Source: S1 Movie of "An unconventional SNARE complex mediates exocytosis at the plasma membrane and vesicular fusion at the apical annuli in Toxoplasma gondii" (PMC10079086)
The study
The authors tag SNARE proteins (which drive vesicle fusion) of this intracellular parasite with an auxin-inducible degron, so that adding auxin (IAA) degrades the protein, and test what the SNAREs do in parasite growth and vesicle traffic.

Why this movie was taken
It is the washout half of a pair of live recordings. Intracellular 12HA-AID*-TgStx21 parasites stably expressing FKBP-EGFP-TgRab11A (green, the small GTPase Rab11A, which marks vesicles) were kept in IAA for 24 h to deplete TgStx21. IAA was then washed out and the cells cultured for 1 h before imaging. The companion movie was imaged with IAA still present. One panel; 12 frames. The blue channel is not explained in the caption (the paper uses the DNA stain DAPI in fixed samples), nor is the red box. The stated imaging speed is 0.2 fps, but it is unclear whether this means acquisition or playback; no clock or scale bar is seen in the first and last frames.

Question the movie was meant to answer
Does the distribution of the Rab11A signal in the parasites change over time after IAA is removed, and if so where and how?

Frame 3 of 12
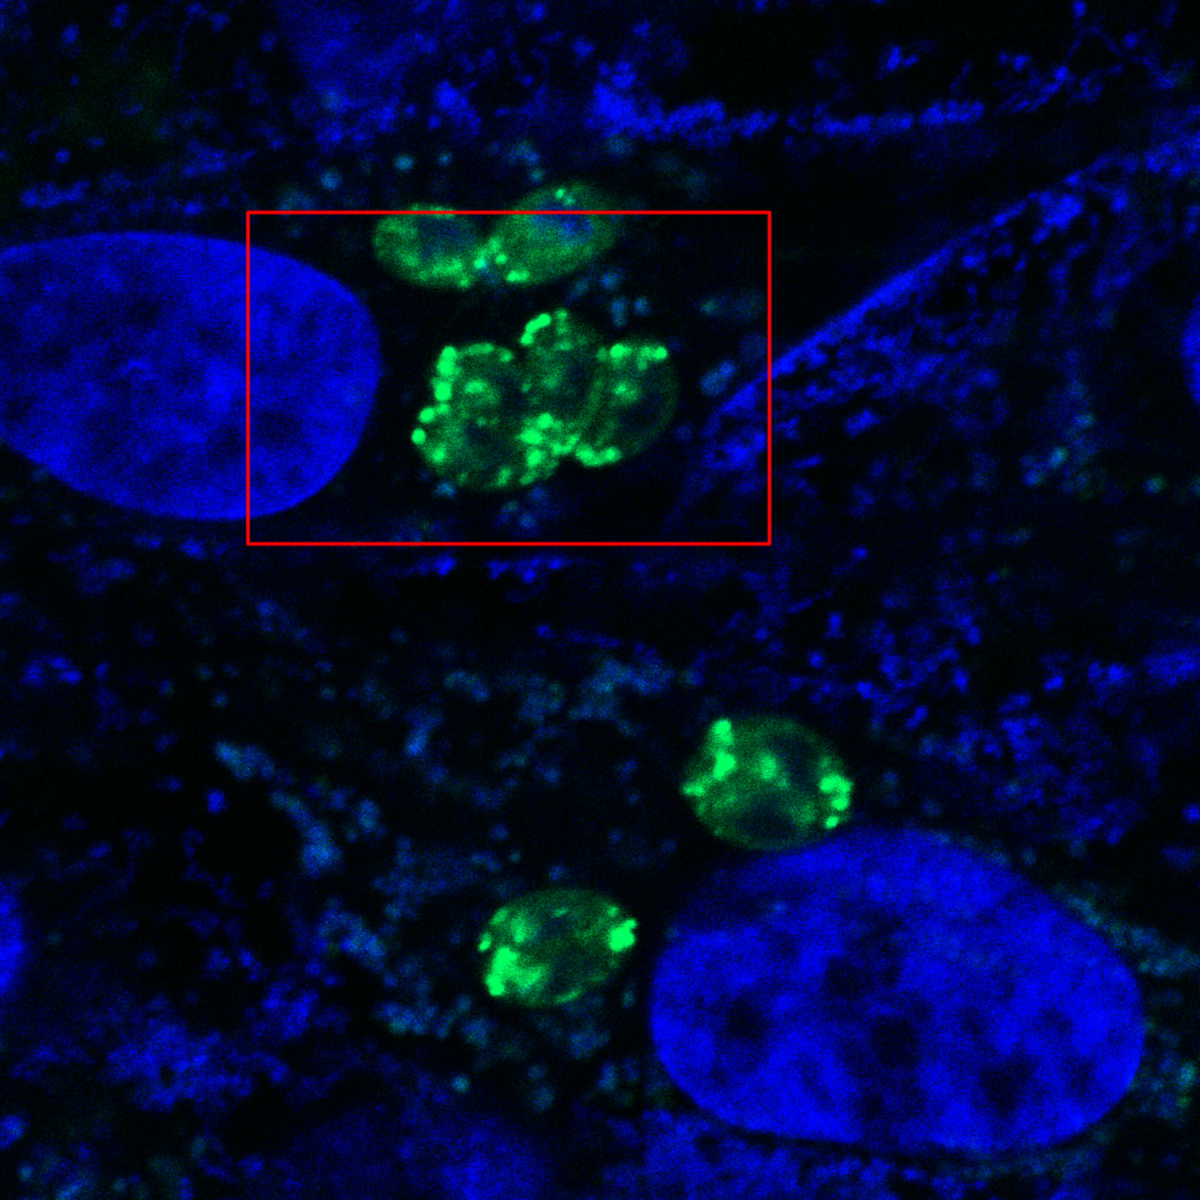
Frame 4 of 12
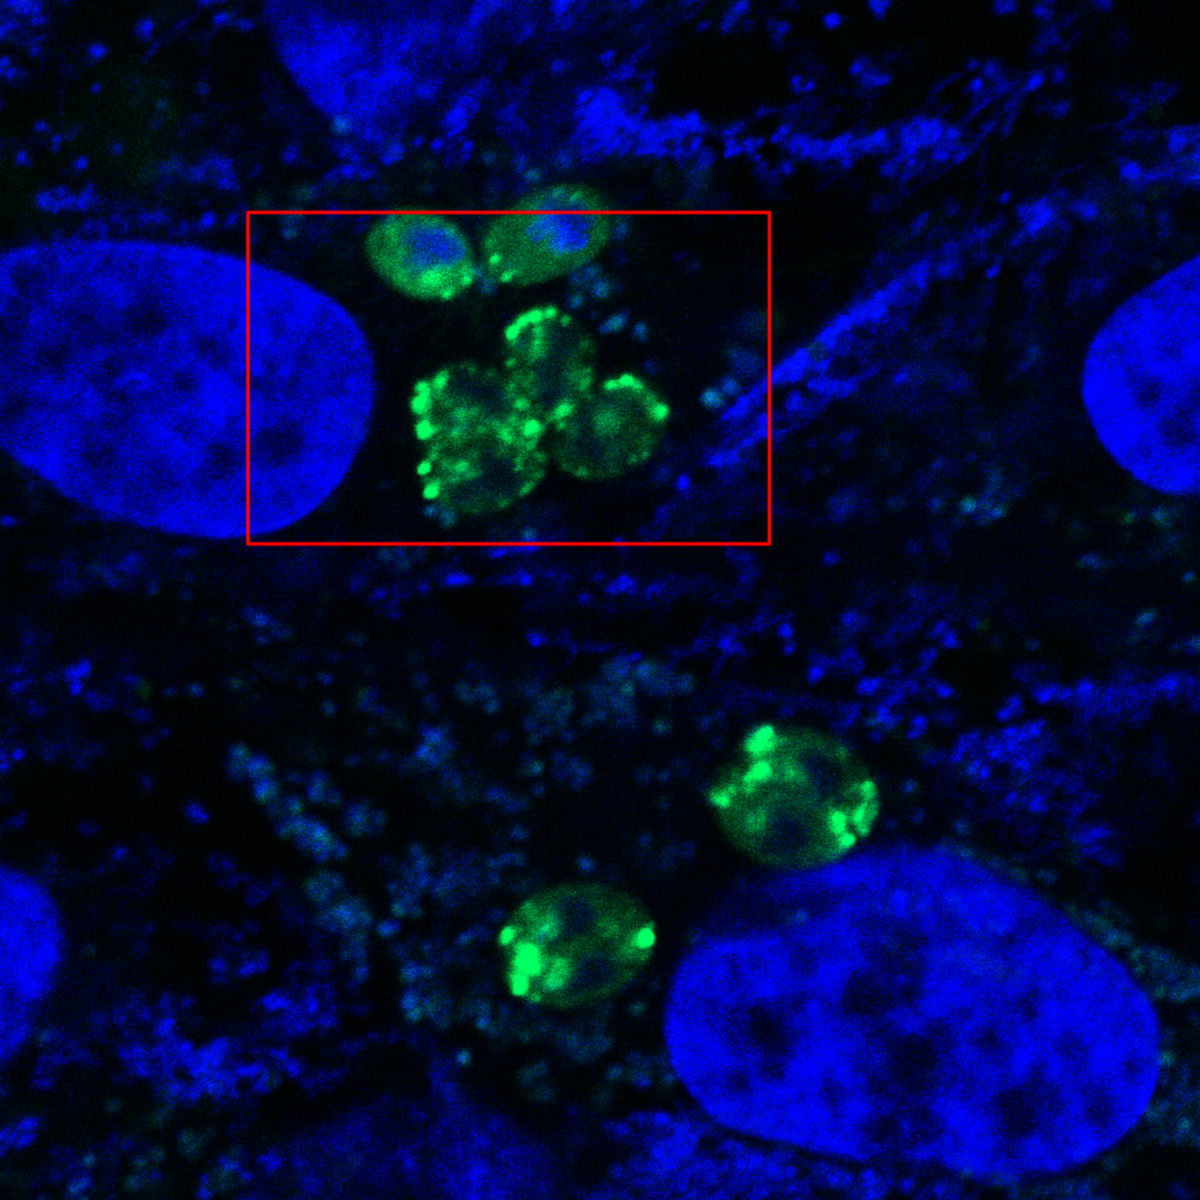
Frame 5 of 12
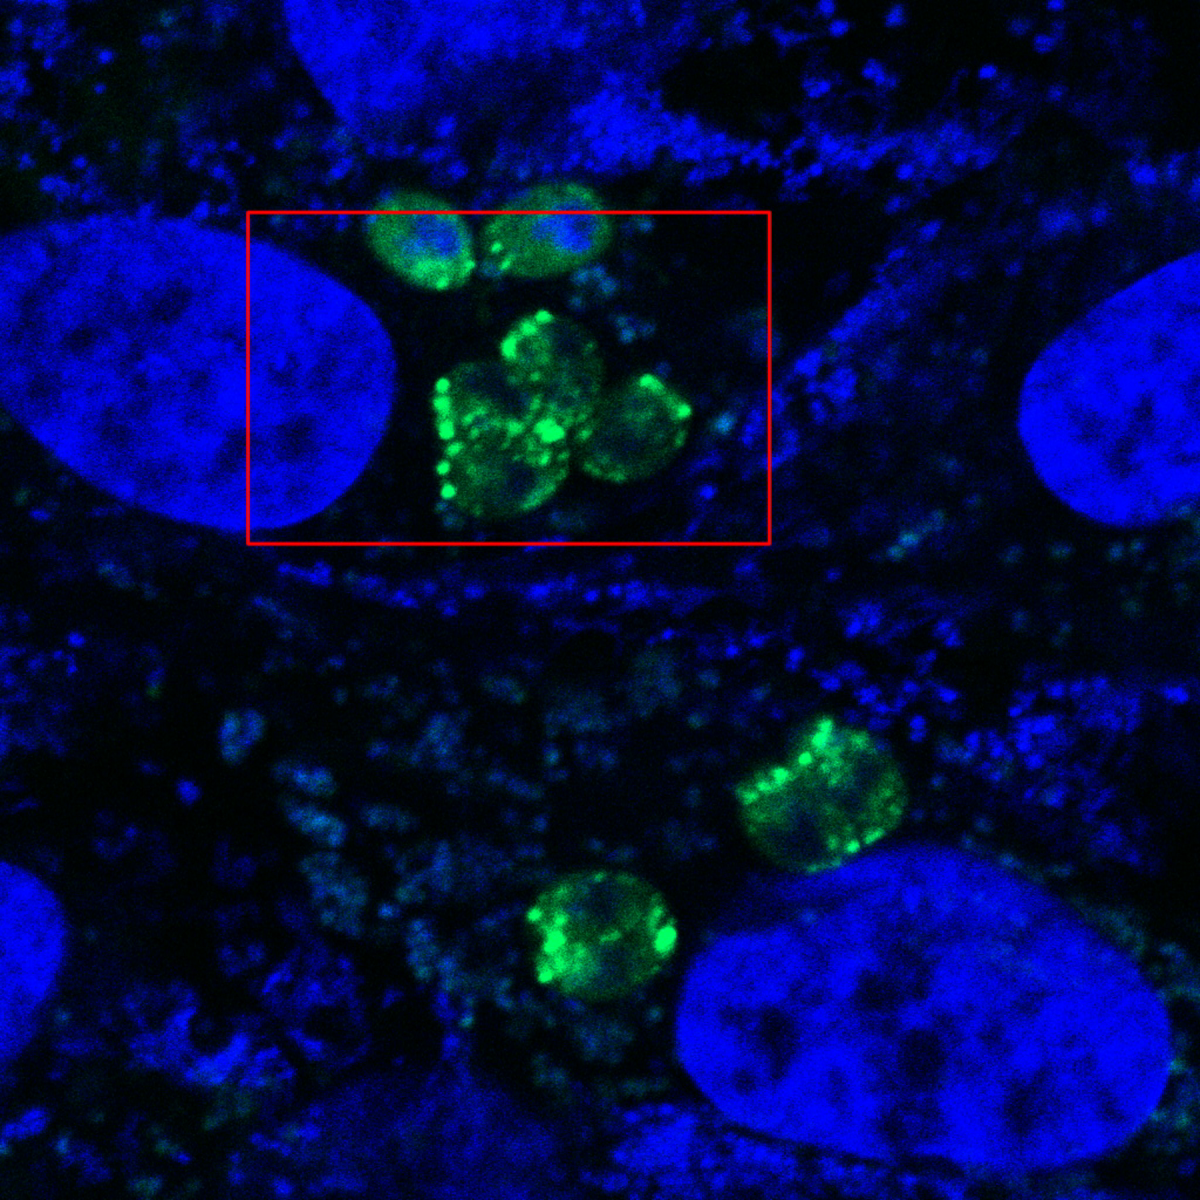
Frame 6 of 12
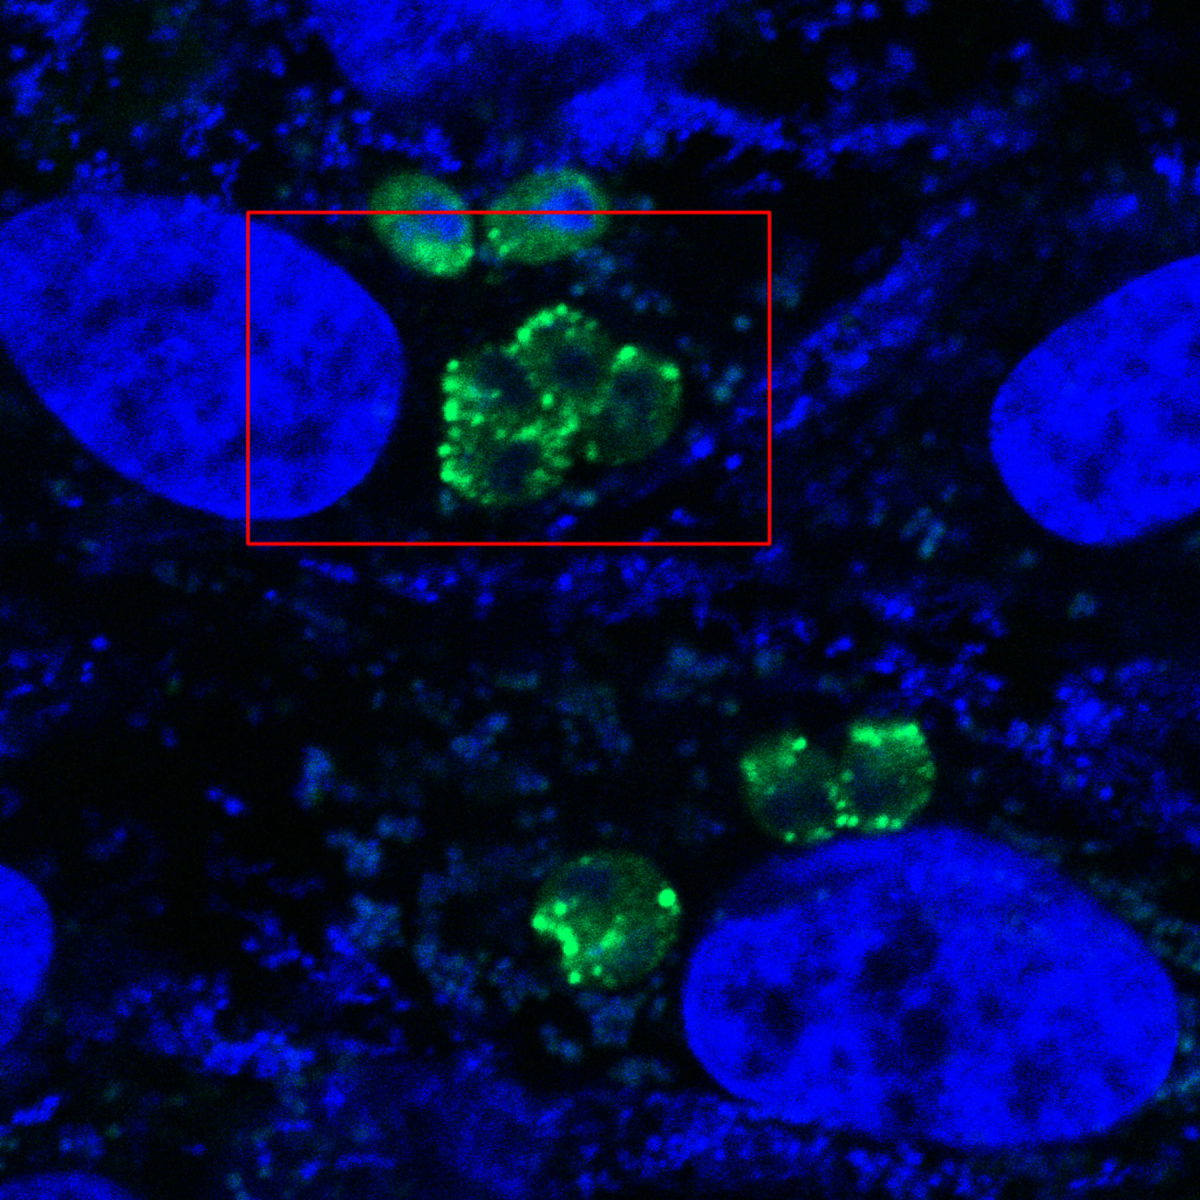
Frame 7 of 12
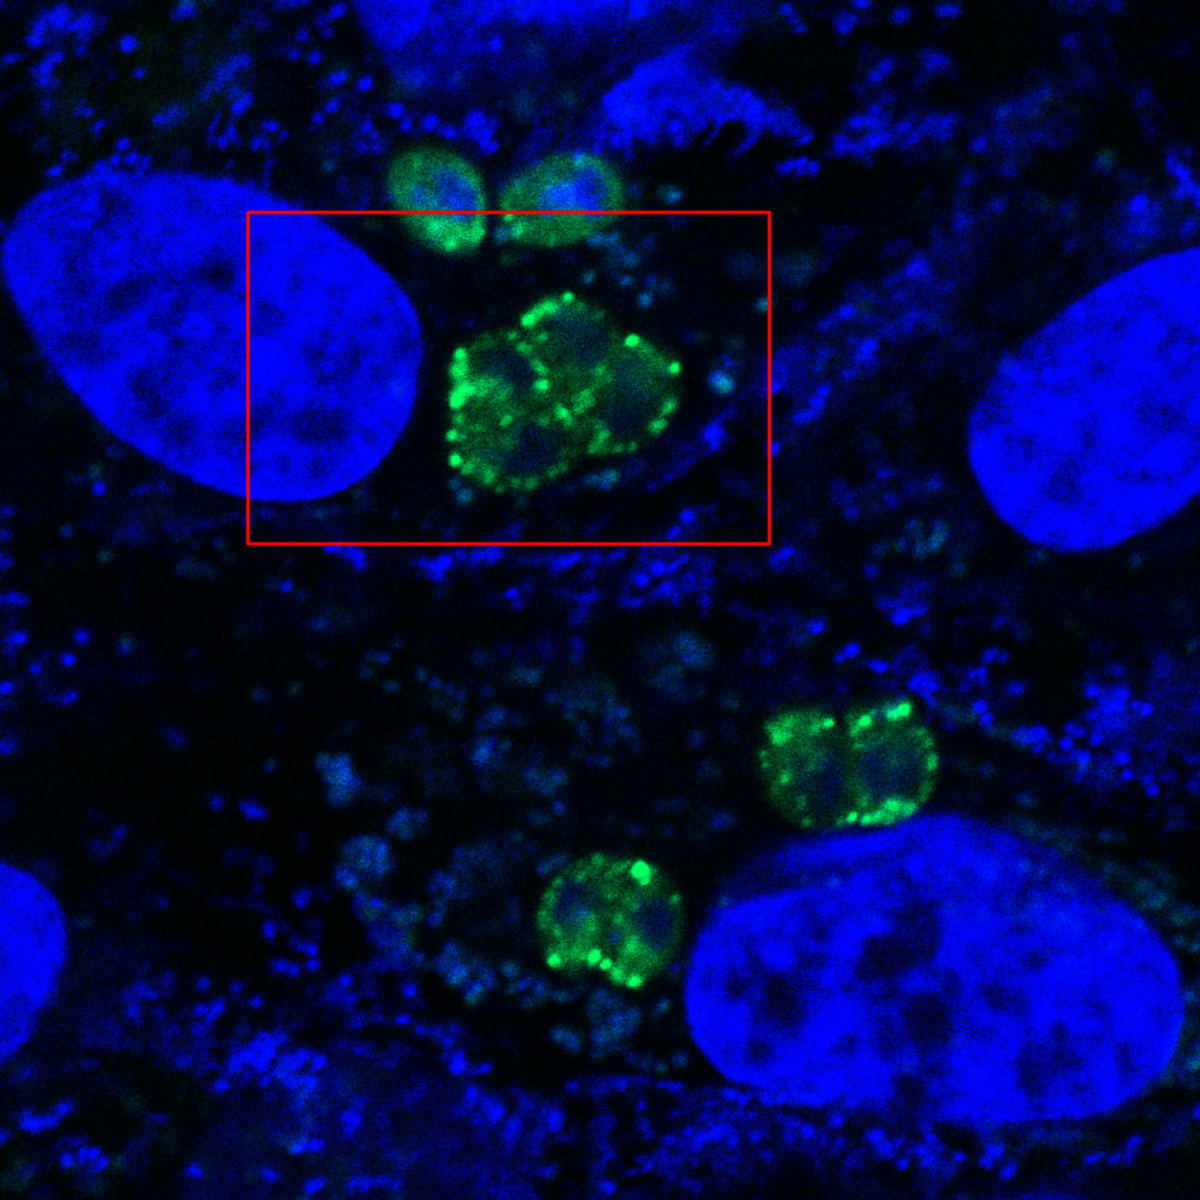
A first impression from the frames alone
Rab11A dispersal and abrupt nuclear dye entry occur together, separately in each vacuole. Seen: the upper pair loses compartments and gains nuclear signal in frames 3-4, the rosette from frame 9, and the lower vacuoles at frame 10, while host nuclei brighten smoothly. Inference: a step in parasite permeability, dye efflux, energy state or health may accompany or cause Rab release. Gradual return of TgStx21 would not by itself predict a dye step. Alternatively, restored fusion may change membrane composition and dye entry.

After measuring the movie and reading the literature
Parasites disperse Rab11A as their nuclei stain
In one washout movie, all five parasite units measured (two single parasites and three groups) lost most of their bright Rab11A spots within about 10-20 minutes of a jump in DNA dye in their nuclei, which hints at an abrupt change in parasite state, although cause and order are untested and one drug-treated parasite showed the dye jump while keeping its main spots.

What is untested comes first. There is one movie per condition, the dye is unnamed, and nothing reports viability, ATP or returning TgStx21. Cause and order cannot be settled. One count also goes against a strict link: in the IAA movie, a single parasite's nucleus jumped from 87 to 186 while its two main apical spots stayed.

The first reader's observation itself holds in the washout movie, in 5 of 5 units. Parasites begin with bright Rab11A spots and nuclei that largely exclude a blue dye. Each unit then changes over one or two frames. In the rosette, 4 of 4 nuclei rise from 34-41 to 102-109 between frames 8 and 9, while the share of green in spots falls from 0.13 to 0.08 and then 0.03. Both lower vacuoles follow one frame later, although one lower-left nucleus rises only modestly. The two upper parasites changed at frames 3-4, about an hour earlier if frames are 10 min apart, as Fig 4E implies.

Simple artefacts do not explain it. Nuclei were in plane beforehand as dark holes in green, host nuclei do not step, and mean green does not fall. The switch is steep, not perfect: lower nuclei creep up from frame 5, and a few apical spots persist.

In the IAA movie, two of three tracked units took up dye gradually and kept their spots. Their largest one-frame rise in blue was 12 and 21 units, against 67-96 in the three washout vacuoles. Dye level alone therefore does not disperse Rab11A.

The authors read the loss of spots as resumed fusion and call it gradual. Their figure shows one vacuole, without blue and without frame 9. A sudden change in energy or membrane state, possibly early injury, would account for the dye step and for Rab leaving membranes; I give this about 43%. Restored fusion that lets dye enter gets about 37%: EGFP is retained, nuclei look intact and the end state resembles untreated parasites. Movement and shape were measured and do not help, because early frames overlap with late ones.

The dispersal is published. Its coincidence with dye entry was not found in the source passages and figures read, or in PMC10857790 and PMC7255593, the nearest other papers opened in part. Decisive tests would be one-minute imaging, dye-free and low-light washout, ATP and viability reporters, a TgStx21 readout and a non-degron line.

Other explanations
1. Restored TgStx21 fusion (authors' view), which also changes the plasma membrane or its transporters and so dye entry: about 37%. For: full dispersal seen only after washout; diffuse end state matches IAA-minus; the paper reports transporters mislocalised on depletion. Against: steep change, nuclei of a vacuole together; restored pumps would more naturally lower dye; TgStx21 was not imaged; a dye step also occurred once in IAA.
2. Photodamage or dye toxicity alone: about 12% (it could also trigger the leading explanation). For: continued illumination, dye undisclosed. Against: the IAA movie largely lacks dispersal; but light dose is not reported, so the two may not be matched.
3. Dye crossing a threshold, unrelated to dispersal: about 5%. S2 rosette nuclei reach about 90-117 without dispersal; the higher boxed-vacuole values may include host edge.
4. Focus, display or bleed-through artefact: about 3%. Nuclei in plane beforehand, hosts do not step, units differ in timing.

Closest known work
Nearest, opened in passages: PMC10079086 (source): same Rab11A dispersal after washout, called gradual; what is left as new is the coincident nuclear dye step and its separate timing in 5 units.
PMC10857790 (opened in passages): same SNAREs at apical annuli, cites the Rab11A accumulation; no washout or dye event in passages read.
PMC7255593 (opened in passages): live Rab11A vesicles and dense granule secretion; no dye entry or abrupt dispersal in passages read.
Abstract only, not opened: PMC5477499 and PMC5375643 (connected parasites within a vacuole, a possible reason for nuclei stepping together); PMC2851653 (P-glycoprotein inhibition in Toxoplasma, not dye entry with Rab release); PMC5107955 (Leishmania GDI with GDP removes Rab5 from endosomes, a mechanism lead).

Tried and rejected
Bleaching (mean green does not fall at the step); focus drift (nuclei visible beforehand); global gain (hosts do not step, units differ in timing); green-to-blue bleed-through (subtracted; signal lies in green-dark nuclei). Motion arrest and rounding: not supported as specific, since early frames overlap and the lower left vacuole still rotates. Ordering of dye and dispersal: not resolvable. First S2 segmentation returned nothing and was redone with a slightly different spot filter, so spot shares are compared within movies. Searches for a matching Toxoplasma report found none, in openly licensed titles and abstracts only.

